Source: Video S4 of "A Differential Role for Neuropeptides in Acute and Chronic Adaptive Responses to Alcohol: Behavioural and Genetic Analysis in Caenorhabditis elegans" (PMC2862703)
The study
The authors expose worms to ethanol either during a test or for hours beforehand, and examine how they move in a 'food race', in which worms placed on a 9 cm agar plate must navigate to a spot of E. coli on the opposite side. Wild-type worms and mutants are compared.

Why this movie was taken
It is a second example of a wild-type adult kept 6 h on 250 mM ethanol, washed in M9 buffer, and then tested on a food race plate without ethanol (the group called 'withdrawn'). Other movies show worms never exposed to ethanol, worms in ethanol, and mutants. Single grey-scale view through a dissecting microscope with no fluorescent marker; the worm is dark on paler agar. The paper does not identify the large blurred dark patch at right. Recorded after 5 min on the plate; playback is 2x normal speed. The methods give 30 s recordings, but the exact span of this file is not stated. No clock or scale bar.

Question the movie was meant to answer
How does a worm move, and what body postures does it adopt, shortly after being taken off ethanol?

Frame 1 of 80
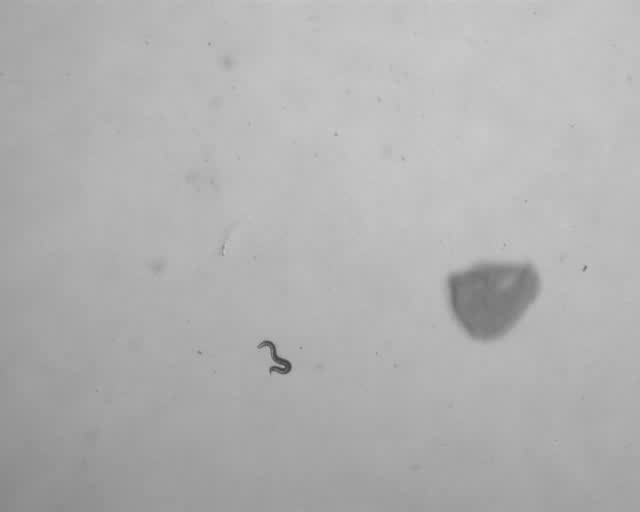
The animal is a single adult C. elegans lying on its side and bending in the dorsal-ventral plane. Its body is a fluid-filled tube under pressure, wrapped in a springy cuticle and lined by dorsal and ventral rows of muscle. Excitatory cholinergic motor neurons contract one side while GABA neurons relax the other. Stretch feedback passes each bend along the body, and command interneurons choose forward or backward travel. In other work, ethanol opens the BK potassium channel SLO-1, which dampens neuronal activity and slows worms. During hours of exposure the nervous system may adapt, so removing the drug could leave it unbalanced. The movie probes this after six hours in ethanol and about five minutes on a drug-free plate.

The worm now holds two bends to the same side, joined by a shallower opposite bend at mid-body: one half folds into a near hairpin, while the other makes a gentler arch. Beyond the hairpin the fine tip flicks the opposite way. Its muscles can therefore still contract strongly, so it is not limp, and the two deep bends are on one side. The finer, sharper tip beside the hairpin is probably the tail, putting the deepest bend in the posterior half. Crawling worms typically form shallower waves, but one posture cannot separate a withdrawal effect from an ordinary turn or reversal, nor show the direction of travel.

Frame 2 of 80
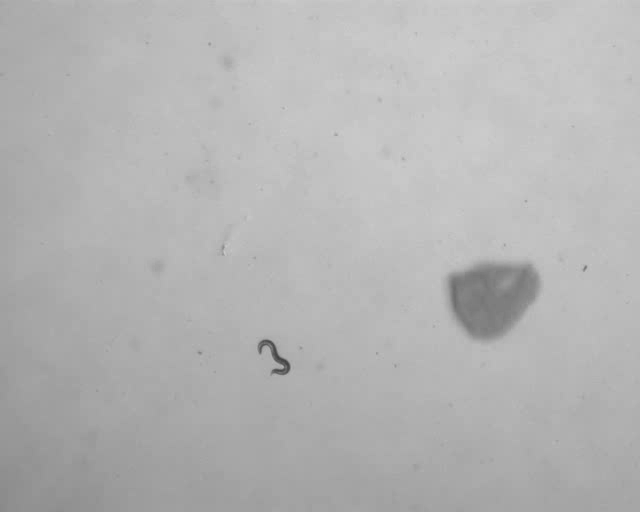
The worm is probably creeping forward, with the blunter end away from the hairpin acting as the head. That end has pushed on and curled further into its existing bend, so the gentle hook is now a deep arch with the tip turned back along the body. Meanwhile the finer end has drawn in slightly toward the hairpin, which has opened a little. A leading end that extends while the trailing end follows along nearly the same track fits a head-to-tail wave and strengthens the guess that the hairpin is posterior.

Underneath, head and neck muscles on the inner side of the arch are presumably shortening further under motor neuron drive, while those inside the hairpin ease off. The mid-body stays on its own track and slides along it by roughly a fifteenth of a body length, so the change of shape comes mainly from slow crawling rather than bending in place. Both bends remain deep, but a single step cannot tell a withdrawal effect from the start of an ordinary sharp turn.

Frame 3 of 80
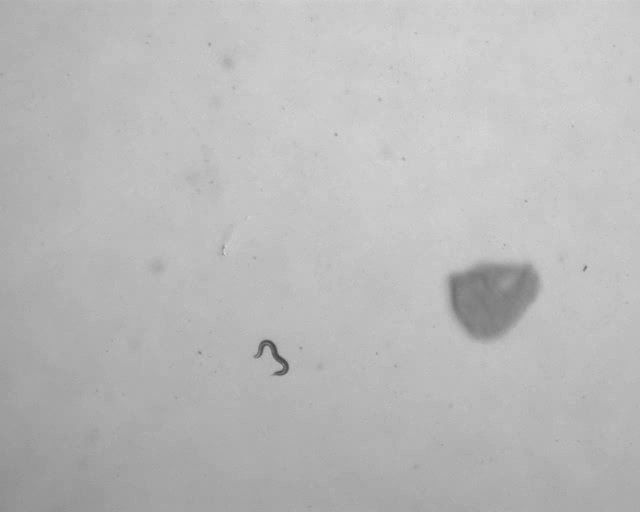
The worm has begun its next bend: the front end, which had been curling ever further toward one side, has swung the other way, so a small opposite curve now sits at the tip ahead of the deep arch. The arch has stayed almost fixed on the agar while more of the front end extends beyond it, so it now lies farther back along the body. This is how a head-to-tail wave drives forward crawling, and it favours a wave over a continuing curl into a sharp turn. The leading tip is also paler, as expected of the pharynx region, while the opposite end tapers to a fine point, strengthening the head and tail assignment.

In other work, head motor neurons such as SMD and RMD drive these alternating swings, and stretch feedback passes them backward. That switching evidently still works here after ethanol removal. The posterior bend has loosened only slightly and the tail has barely advanced, so progress remains small.

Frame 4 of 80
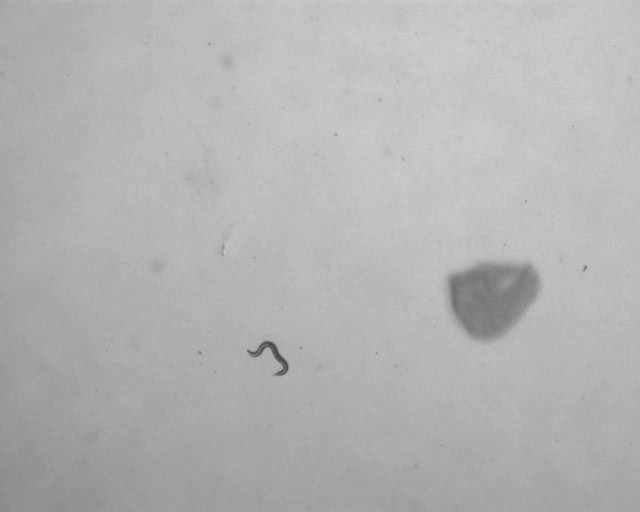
The worm is deepening the new bend behind its head, so the opposite curve that was only starting is now a full trough involving the neck as well as the tip. The head has swung outward and forward. The arch behind it stays nearly in place but opens wider, and a straighter stretch separates it from the tail hook, which curves to the same side as the arch. Passing of the new bend from tip to neck is what continued forward crawling predicts, and it argues further against a tight, one-sided turn.

Head and neck muscles on the new inner side are presumably shortening while the opposite row relaxes, with stretch feedback recruiting the next segment back. Much of the head's reach comes from the arch unfolding, because the tail tip has drawn in only slightly and the posterior hook persists. The front is therefore reshaping faster than the rear follows, perhaps just normal wave timing or perhaps a withdrawal effect. The pale tip is less evident now, so movement is the better evidence for which end is the head.

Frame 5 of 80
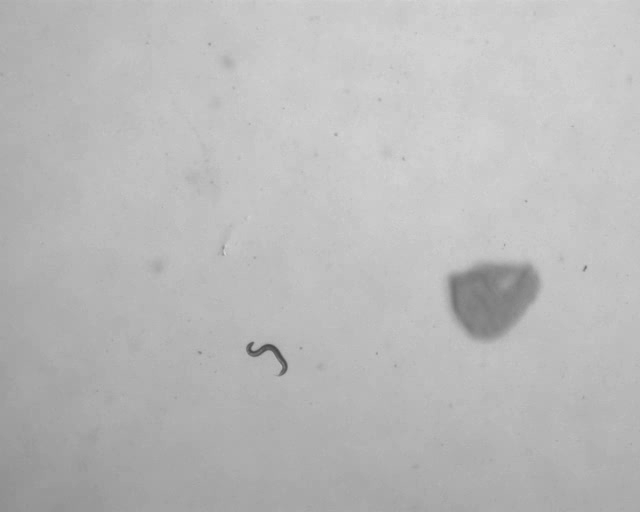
The worm is driving its new head bend to an extreme: the trough behind the head has tightened into a deep hook, with the tip now curled back toward the arch. The muscles on its inner side are presumably still shortening, so the head motor neurons have not yet switched sides. The head folded just as deeply the other way earlier, then released into a travelling wave. Large bends to both sides suggest exaggerated swings rather than a bias to one side, possibly reflecting altered excitability after ethanol removal, although an ordinary turn or head search could look similar.

Behind it, the arch flattens further and the tail hook opens as the tail tip draws in along its curve, so the rear is now following forward. The body gains little ground because much of the front's movement goes into curling. That hook also weakens my earlier argument against a sharp turn; whether the head next swings back will help decide.

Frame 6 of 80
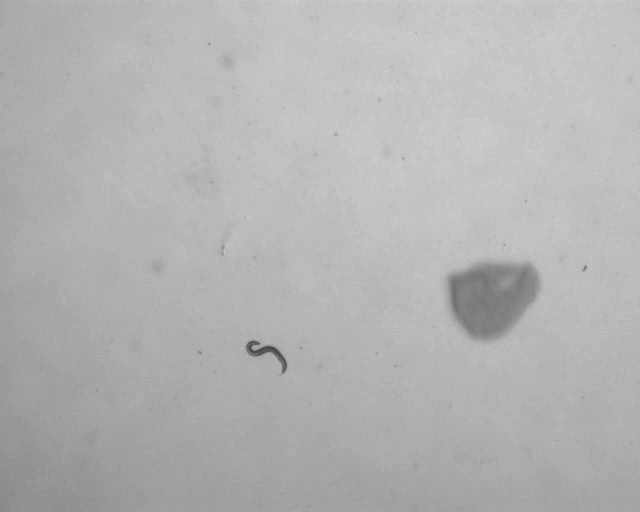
The worm has kept its head muscles contracted on the same side, so the head has not yet swung back. Instead the hook has lengthened: the tip now curves round past the neck and points back toward the mid-body arch. The outer edge of the hook has barely moved on the agar, which suggests the head is sliding forward along a curved track while the neck follows it, rather than the bend simply tightening in place.

Behind it the arch has flattened a little, and the tail has drawn in and lost more of its hook, so the rear is moving up as the front turns. Bending is now concentrated near the head, perhaps because head motor neurons stay active on one side longer than usual while the wave fades toward the tail. This favours a steep reorienting turn more than the last frame did, but an exaggerated crawling swing, possibly related to withdrawal, remains possible until the head reverses or touches the body.

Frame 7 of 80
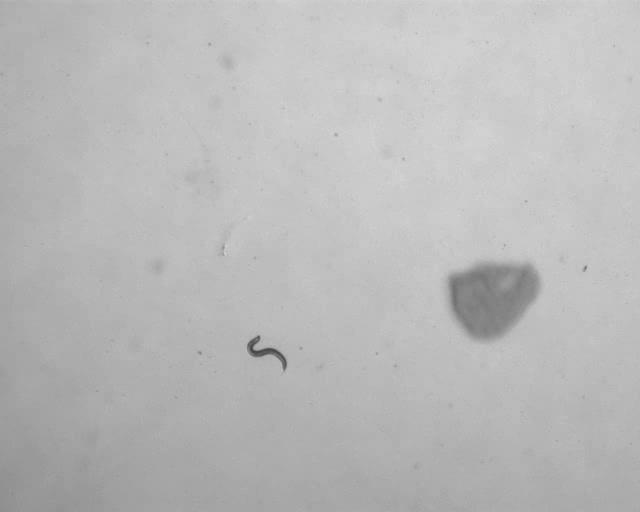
The worm has released its head hook: the tip has swung out from the mid-body and the head is now nearly straight, pointing away from the arch. The inner head muscles are presumably relaxing as drive shifts to the opposite row, although no clear counter-bend has formed yet. The neck bend holds its place on the agar and stays tight, so the curve now lies just behind the head instead of including it. That is the reversal I was waiting for. It weakens the steep-turn reading in my last note and favours forward crawling with unusually deep head swings.

The arch now curves more evenly into the rear half and the tail has shifted only slightly, so bending is still reaching the posterior; my suggestion that the wave fades there looks too strong. The body again reshapes more than it advances. Exaggerated swings with little progress could reflect withdrawal, but this movie alone has no untreated comparison.

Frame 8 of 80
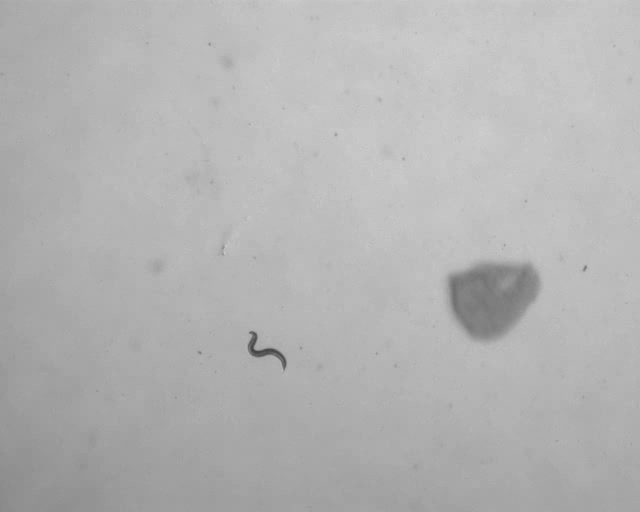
The worm has switched its head muscles to the opposite side, completing the reversal that was only implied before. The head has swung right across, and its tip now hooks the other way, forming a small counter-bend, while the tight neck bend behind it opens into a broader curve. The muscle row that had been relaxing is presumably now driven by its head motor neurons as the other row is released. Deep head bends have now followed on both sides, which argues further against a sustained one-sided turn.

From the mid-body arch to the tail, the worm has hardly changed shape or place, and the tail tip has drawn in only marginally. This step is therefore mostly a head and neck swing, with little thrust from the rear. The new bend may start the next backward-travelling wave, but it could also be a head-searching movement during a near pause. Whether it spreads past the neck will separate these; neither by itself shows a withdrawal effect.

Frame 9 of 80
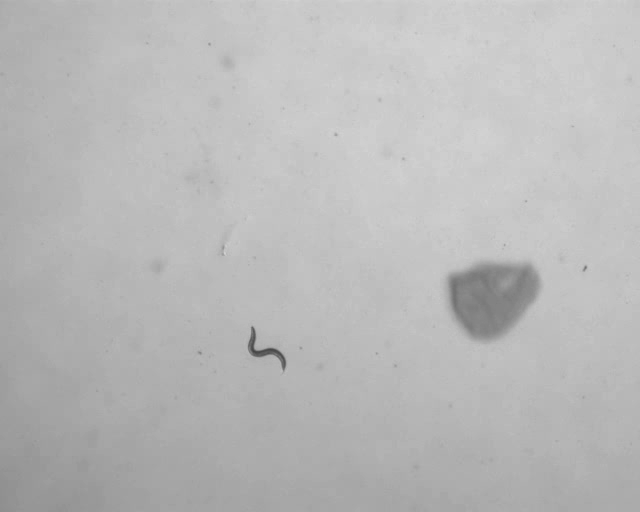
The worm has released the small head bend instead of passing it backward. The tip that was hooked over has unfolded, leaving the head almost straight with only a faint trace of the counter-bend. Head muscles on the contracted side are presumably relaxing, perhaps with a little drive to the opposite row. The head reaches farther out mainly because it has uncurled.

Behind the neck, the worm holds nearly the same posture in the same place: the neck bend, mid-body arch and tail barely change. This answers the test I set last time, at least for now: a bend that fades before recruiting the body fits a head-searching swing during a near pause better than the start of a crawling wave. In other work, head motor neurons can move the head semi-independently of the ventral cord motor neurons that bend the body. Brief pauses also occur in untreated worms, so this alone is not evidence of withdrawal.

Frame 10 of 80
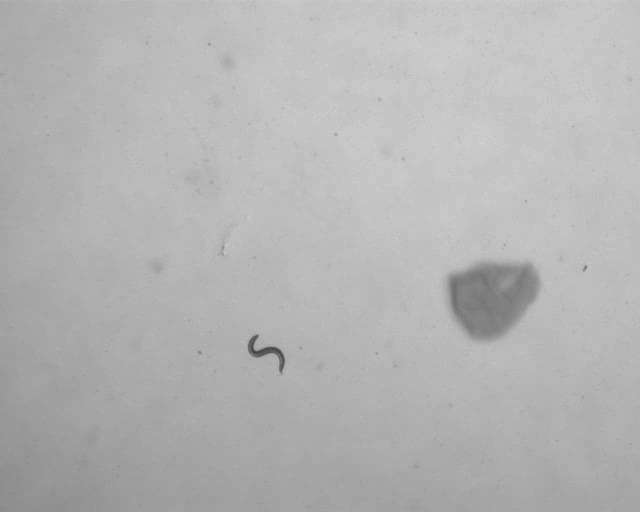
The worm is starting to back up while its head swings to the side of the standing neck bend. The nearly straight head now curls inward and joins that bend as one deep, even hook, so the head muscles on the inner side are presumably shortening again. The head has thus gone from one side to the other and back, but this time it also draws in.

The rear is where the direction changes. The mid-body arch has deepened, and the tail has swung inward and pushed away from the head, leaving the whole animal in a compact S. The neck bend and arch keep their places on the agar while the body slips tailward through them by nearly a tenth of its length, so both now lie slightly nearer the head. That fits the forward program giving way to backward drive, with posterior muscles pulling first. The head leaves its old track because it bends as it withdraws. A switch from forward to backward is ordinary behaviour in untreated worms too, so only the depth of the bends hints at withdrawal.

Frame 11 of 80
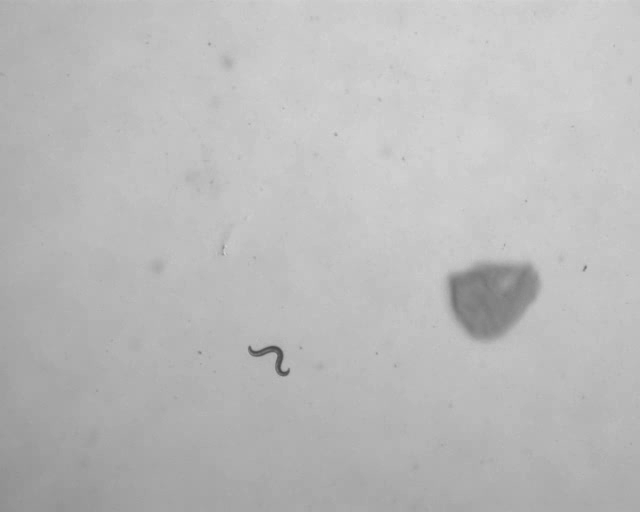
The worm is now plainly reversing: it slides tail-first, and the head withdraws along the curve it occupied a moment ago. The neck bend and mid-body arch stay almost fixed on the agar while the body slips back through them by about a seventh of its length, so both bends now lie nearer the head. The fine-tipped tail has pushed onto fresh agar and formed a new hook to the opposite side. This is a tail-to-head wave.

In other work, AVA command interneurons drive A-type motor neurons to produce backward crawling (PMC5780044), so the forward program has presumably been suppressed here. The rear clearly generates deep, alternating bends with thrust, which argues against posterior weakness after ethanol removal. The arch has tightened too, so bends remain strong backward as well as forward. Untreated worms also reverse spontaneously, so the switch itself does not demonstrate withdrawal.

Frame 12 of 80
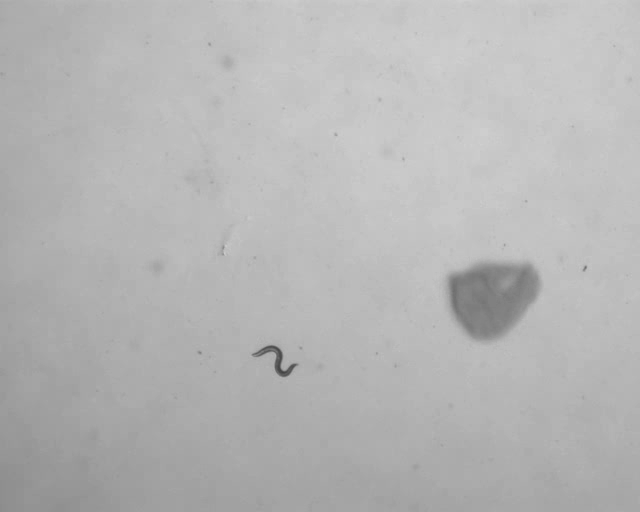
The worm continues to reverse, and its backward wave is producing real travel. The tail has pushed farther onto fresh agar, and its fine tip is starting to bend the opposite way, the likely start of the next wave. The head has slid back out of its old neck bend, so that curve has run off the front of the body. The mid-body arch and the bend near the tail hold their places on the agar while the body slips through them, and both now lie closer to the head. The withdrawing tip is pale, as expected of the pharynx region, which supports the head assignment.

Head and tail shift by similar distances along the body's path, so the muscles are turning bending into thrust with little slip. A-type motor neurons are presumably recruiting successive segments from tail to head. The body retreats at two to three times the pace of its earlier forward creep. The bends stay deep, but coordination looks intact.

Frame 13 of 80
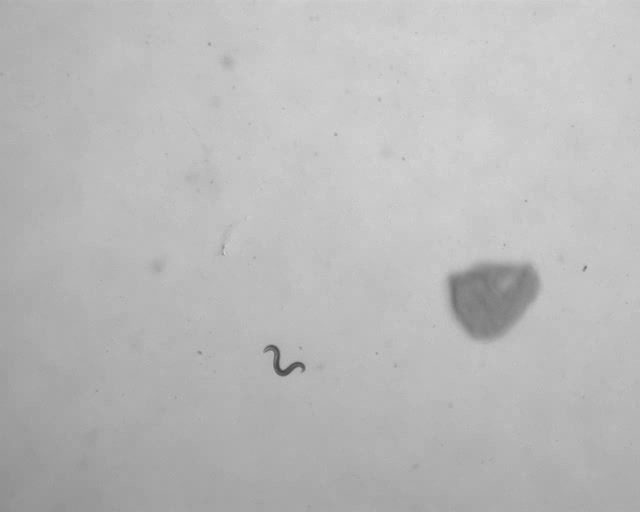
The worm is still reversing, and the faint curl at its tail tip has grown into a full bend opposite to the one ahead of it, confirming that it was the start of a new wave. The posterior muscles on the new inner side are presumably contracting under A-type motor neuron drive while GABA neurons relax the opposite row. The two older bends stay almost fixed on the agar as the body slides back through them. The former mid-body arch now curves the head and neck, and the bend that was near the tail now lies around mid-body.

Head and tail again shift by similar distances along the path, so there is still little slip. The head tip sits slightly inside its old track, hinting at some extra head flexion. Repeated, regularly alternating bends argue against impaired rear coordination in this withdrawn worm. Their depth remains notable, but without an untreated comparison it cannot be assigned to withdrawal.

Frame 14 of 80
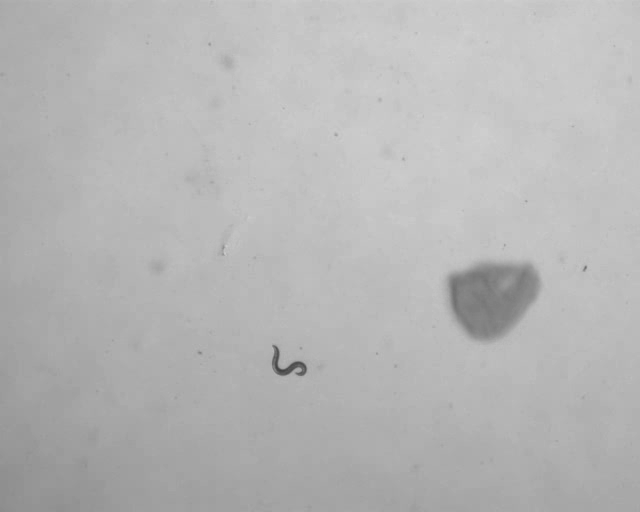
The worm is still backing up, but its tail has kept curling to the same side instead of starting the next opposite bend. Posterior muscles on the inner side presumably remain contracted, perhaps because A-type motor neurons or the GABA-mediated release have not yet switched sides. The tail bend has become a deep hook, with the fine tip pointing back toward mid-body. Its outer edge has moved only slightly, so the tail is mostly travelling round a curved path as it tightens.

The rest of the body follows: the head has slid out of its arch and is now almost straight, while the bend that was at mid-body stays in place on the agar and lies farther forward on the animal. The little extra head flexion I noted has gone. Thrust still reaches the head with little slip, so the reversal remains coordinated. The deep posterior hook mirrors the earlier head hooks, suggesting unusually deep bending in both directions, possibly related to withdrawal. A prompt counter-bend at the tail would favour an exaggerated wave over prolonged one-sided contraction.

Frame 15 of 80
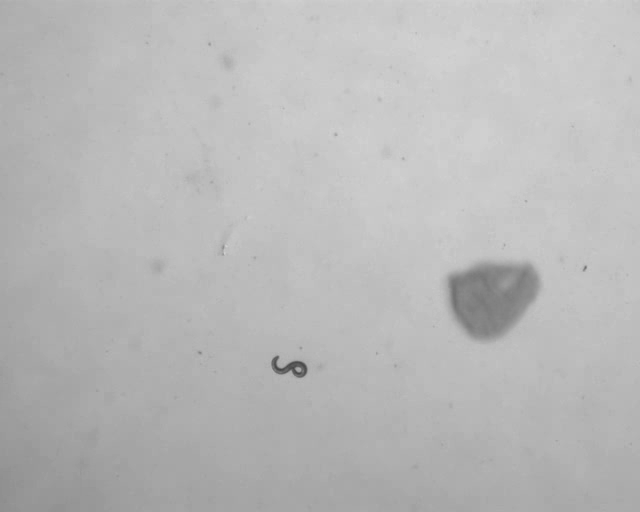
The worm is still backing up, but its tail muscles have not switched sides. The posterior hook has closed into a loop, and the tail tip now appears to meet the body near its middle. The prompt counter-bend I set as a test did not appear, so prolonged one-sided contraction at the tail now looks more likely, perhaps because A-type drive persists or release of the inner muscles is delayed. The outer curve of the loop has barely moved, so the tail is still mainly sliding round its curved path.

The front follows: the blunt head end has withdrawn into the standing bend, and its once-straight segment now curves with it, perhaps helped by slight extra head flexion. Thrust therefore still passes along the body, but the loop carries the tail back toward the animal and limits net retreat. Omega turns normally fold the head toward the tail, so this tail-led coil is different; it may reflect withdrawal, though untreated worms are needed for comparison.

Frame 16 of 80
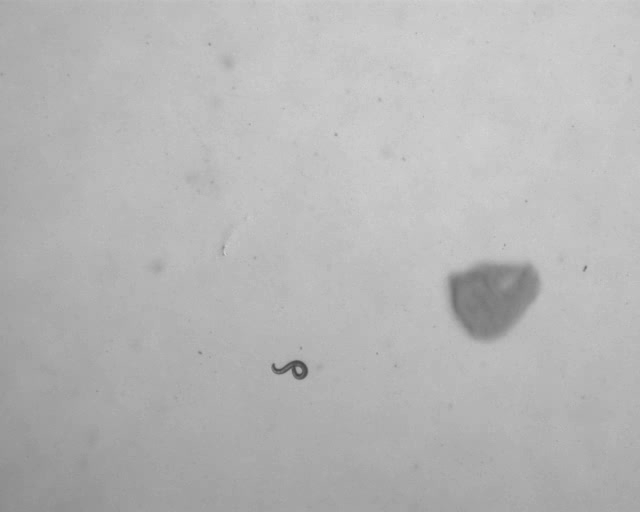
The worm keeps sliding tail-first into its loop. The free head end has slipped back along its own track, the bend beside it is shallower, and the loop has widened as more body enters it. Muscles on the inside of the loop are presumably still contracted, with no counter-bend visible. The looped tail tip now seems to press against the body, so contact may be blocking its path and forcing the loop to grow outward rather than tighten.

The coil outwardly resembles an omega turn, but in other work those are led by a deep ventral bend of the head as forward crawling resumes (PMC3614513). Here the fine-tipped end leads, so the backward program and the posterior muscles are forming the loop. Whether the tail tip slides along or across the body, or withdraws, will show if backing can carry on. This extreme one-sided bending may or may not reflect withdrawal.

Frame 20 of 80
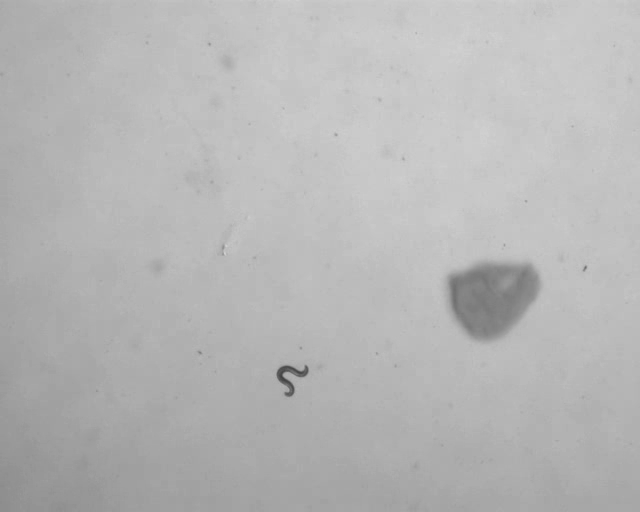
The worm completes a coiled turn and backs out of it with the tail still leading. The tail tip slides along the body, passes the withdrawing head where the two ends lie side by side, and swings into a bend of the opposite sense. The head follows the old loop track, so the coil opens into an S and the tail sets off at a steep angle to its earlier path. By the end of the interval the tail tip is already hooking again toward the side of the first loop.

Muscles on the inside of the loop evidently released and the opposite row took over, so the one-sided contraction was not a lock. The counter-bend now lies farther forward on the body, as a tail-to-head wave requires, and A-type motor neurons presumably still drive the retreat. This is like an omega turn run in reverse: in other work the head leads that turn as forward crawling resumes (PMC3614513), with RIV and SMD head neurons implicated in the ventral bend. Those head neurons need not be involved here. An extended retreat with a tail-led loop might be a withdrawal effect, but that needs comparison across worms.

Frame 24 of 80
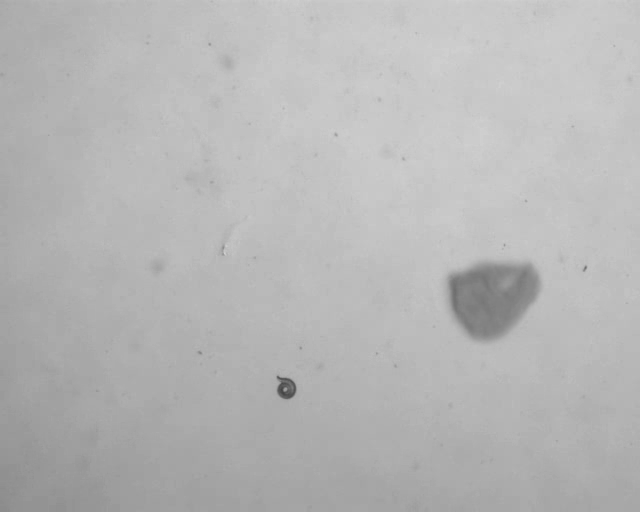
The worm has backed into a second, tighter coil. Its tail kept bending to one side until it closed a loop, and the body then slid in behind it, so only the slender head end still projects. The head retraced the old S-shaped track while the coil stayed in place on the agar, which fits a deep tail bend spreading forward along the body during backward travel.

Muscles on the inside of the curve are presumably contracted along most of the body, with the opposite row released. The counter-bend that would steer the tail out never started, so backward thrust only wound the animal up.

This coil turns to the same side of the body as the first loop. The tail bend between them, and the one that began the reversal, went the other way and did not close into a loop. The fault therefore looks one-sided: tail bends to one side end promptly, while those to the other twice close into loops. Which side is dorsal cannot be seen. Poor termination of posterior bends, perhaps from altered excitation-inhibition balance in withdrawal, is a possible cause, but untreated worms are still needed for comparison.

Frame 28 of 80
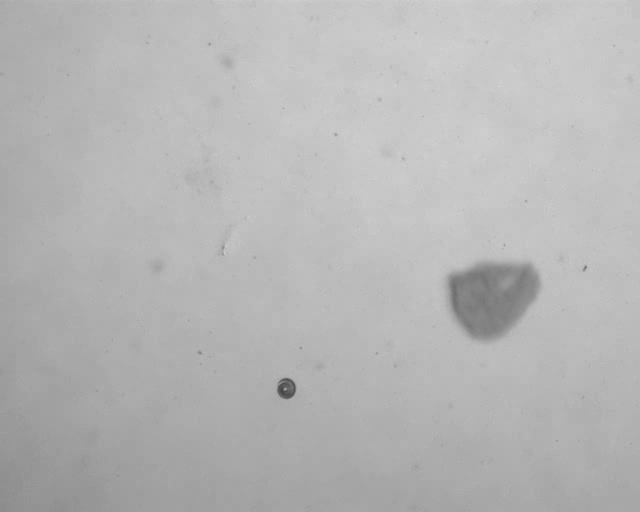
The worm has wound itself up completely and then stalled. Its projecting head slid into the spiral at the start of the interval, and the coil has since kept almost the same shape and place, with the small central opening still there. The last backward movement therefore ended with the whole body curved to one side, leaving no opposite bend to push against the agar.

The body wall muscles on the inside are probably still contracted, because the springy cuticle and internal pressure would tend to straighten a relaxed worm. Persistent cholinergic drive or weak GABA-mediated release could maintain this, and in other work some mutants with disturbed motor signalling coil similarly. The water film that sticks neighbouring turns together may also help hold it. The first coil flowed straight into an exit, whereas this one is held, strengthening the case for poor bend termination, possibly from withdrawal. The tail is at the centre and the head outermost, so whether the head draws out along its track or the tail pushes out from inside should show which motor program recovers.

